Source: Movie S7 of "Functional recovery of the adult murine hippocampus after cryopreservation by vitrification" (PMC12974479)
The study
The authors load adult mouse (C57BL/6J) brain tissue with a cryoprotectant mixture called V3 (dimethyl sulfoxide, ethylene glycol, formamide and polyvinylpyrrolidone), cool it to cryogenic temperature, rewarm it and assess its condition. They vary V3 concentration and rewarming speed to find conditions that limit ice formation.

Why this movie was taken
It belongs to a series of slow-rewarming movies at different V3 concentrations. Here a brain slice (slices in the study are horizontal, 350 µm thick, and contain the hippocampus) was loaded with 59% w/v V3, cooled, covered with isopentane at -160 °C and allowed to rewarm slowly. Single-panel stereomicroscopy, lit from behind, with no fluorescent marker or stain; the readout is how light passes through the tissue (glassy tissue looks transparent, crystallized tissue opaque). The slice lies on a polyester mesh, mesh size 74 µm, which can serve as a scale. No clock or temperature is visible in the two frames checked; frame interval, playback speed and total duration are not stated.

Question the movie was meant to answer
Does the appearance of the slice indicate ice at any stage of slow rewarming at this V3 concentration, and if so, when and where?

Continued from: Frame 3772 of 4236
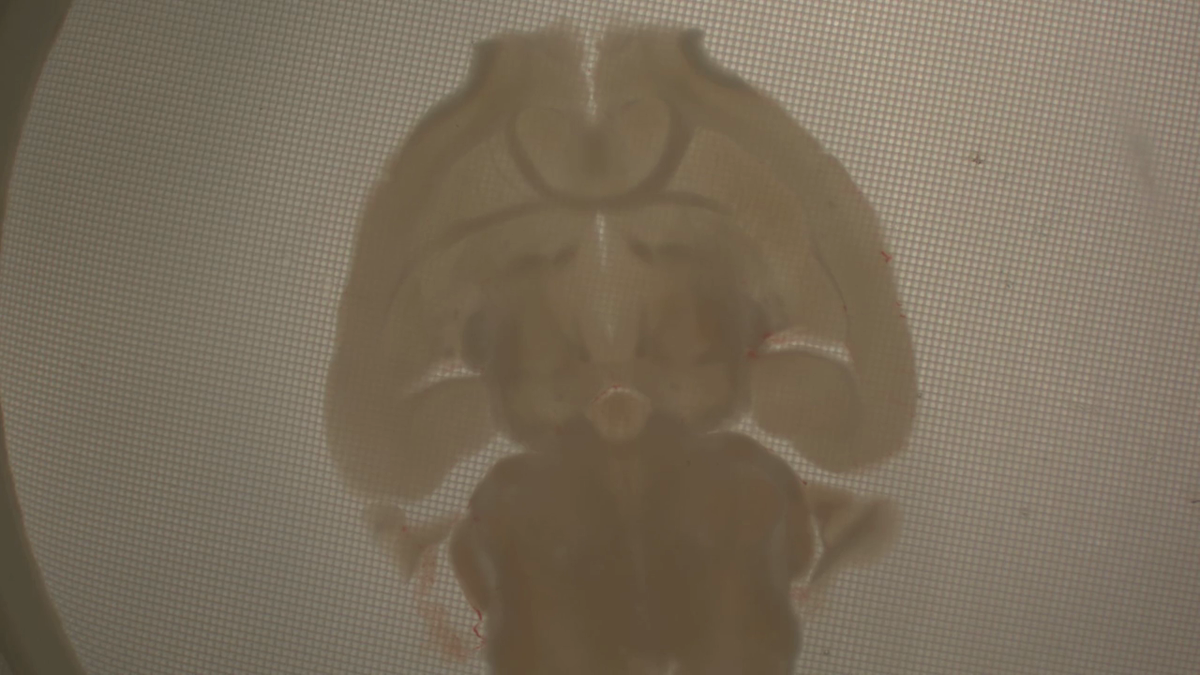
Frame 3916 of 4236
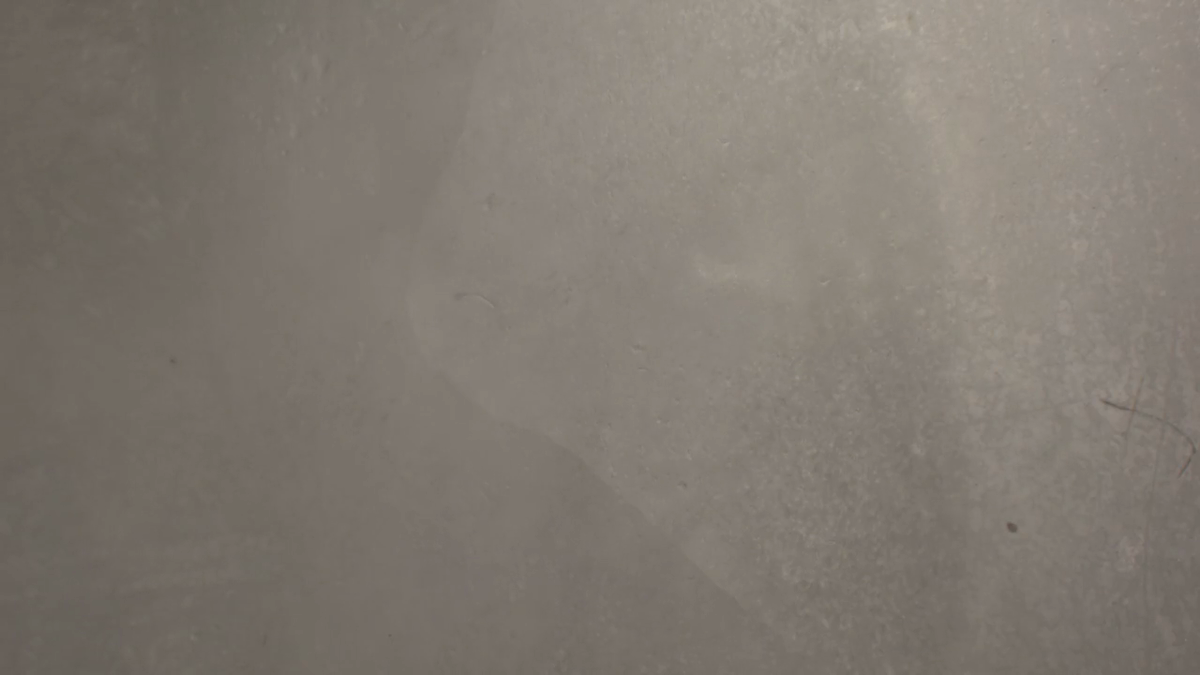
The slice keeps its clear state for most of this interval, then leaves the view, so the tissue readout stops here for now. Until shortly before the end, mesh still shows through the striatum and the tissue beside the third ventricle, with no cloudy focus or front. The V3 there therefore probably remains a viscous liquid with little or no light-scattering ice.

Around frame 3889 the slice shifts with its surroundings and its internal borders soften. The bare mesh beside it fades too, so handling and loss of focus explain this better than crystals forming in the tissue. The dark wall of the dish then sweeps across the field, and brain and mesh are gone, replaced by a scratched, mottled surface with a dark fibre. The operator has lifted or slid the dish away, probably exposing the stage beneath. Crystallizing tissue would darken in place under this back lighting, not vanish with its mesh, so this blank field is no evidence of ice. Sparse ice in the myelin-rich brainstem remains unresolved.

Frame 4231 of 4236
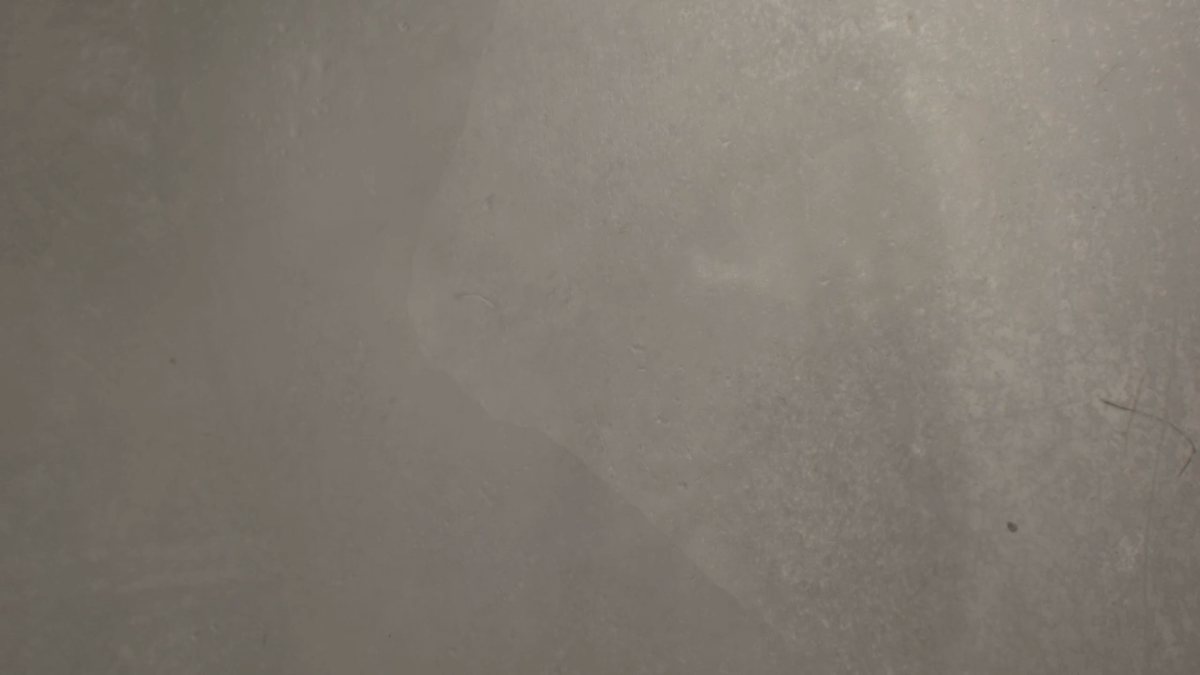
The slice does not return before the movie ends, so nothing more can be learned about its tissue. The exposed surface, with its scratches and dark fibre, stays fixed throughout, as expected of a bare stage once the dish has been removed.

The answer therefore rests on the earlier warming. The cortex, striatum and ventral hippocampus never darkened strongly, as the 56% slice does when it crystallizes, and mesh showed through much of them while the frozen-looking residue outside disappeared. At 59% V3, the remaining water therefore probably passed from glass to viscous liquid with little or no light-scattering ice. The one possible exception is the grain that swept from one hemisphere to the other. It passed without marked darkening, and the bare mesh cleared in the same direction, so it was more likely a surface film than ice in the tissue.

Sparse ice in the myelin-rich brainstem, or crystals too small to scatter light, cannot be excluded. Without a temperature readout, complete melting is not shown either, and transparency says nothing about whether neurons and synapses still function.

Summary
In this slice, V3 replaces part of the tissue water and makes the rest so viscous that cooling should leave a glass rather than ice. On slow rewarming, molecules regain mobility and any nuclei could grow. From frame 1 to about 2017, cortex, striatum and ventral hippocampus kept passing light, apart from a fog that veiled the whole slice around frames 270–430 and cleared. A floating mass, probably frost, then hid one lateral cortex, heavily by frame 748, and cleared by about 921, revealing no opacity. Between about 2050 and 2800, a fine grain swept across the slice: first the hemisphere away from the residue, then the tissue beside the third ventricle, and last the lateral cortex beside the residue, around frame 2660. Bare mesh sharpened in the same direction. From about 2800 to 3772, residue beside the slice disappeared, probably by melting or dissolving, and mesh showed through much of the tissue, so V3 there was probably by then a viscous liquid. The slice kept its outline, with no visible swelling or shrinkage. It left view just after frame 3889 and did not return.

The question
The movie answers largely: the slice shows no definite ice at any stage while in view. In the study's 56% slow-rewarming movie, crystallization spreads as a front from one lateral cortex and darkens the tissue by roughly 25–35% relative to the mesh, then reverses on melting. No such front or strong darkening occurs here at 59% V3, and mesh shows through cortex and striatum at frames 2809 to 3868. The only candidate is the grain of frames 2050–2800; it crosses anatomical borders, dims the tissue by only a few percent and runs with the clearing of bare mesh, so a surface film of frost or V3 is likelier than ice in the tissue. Fog hides detail around frames 270–430, the floating mass hides one lateral cortex until about 921, and the dark brainstem could mask sparse ice throughout. Without temperature, neither the glass transition, the ice-growth range nor complete melting can be placed. From about frame 3905 no tissue is shown.

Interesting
1. The grain moved from one hemisphere to the other over some 300 frames instead of appearing everywhere at once. This probably records warming crossing the dish and softening a surface film; a similar grain lies over the tissue-free ventricle in the 56% movie before ice appears. Brief, fine crystallization inside the tissue is less likely but not excluded. Thermocouples at both sides of the slice, with cryo-X-ray diffraction or polarized light, would test it.

2. Myelin-rich tracts stayed darker than grey matter, and the commissure gained contrast by frame 2809. Myelin lipid probably scatters light even in V3, though lower V3 uptake could contribute. I am fairly sure of the tract pattern, but not of its cause. Raman mapping of V3 and water, with myelin staining or a myelin-deficient mouse, could separate these.

3. Red threads at the cortical edge and ventricular cleft probably are blood left in surface or choroid plexus vessels. Such pockets might load V3 differently and favour ice nucleation, but none was seen starting there. I am moderately sure they are blood, while their effect is a guess. Comparing well-flushed and unflushed brains, with vessel staining and cryo-microscopy, would test it.

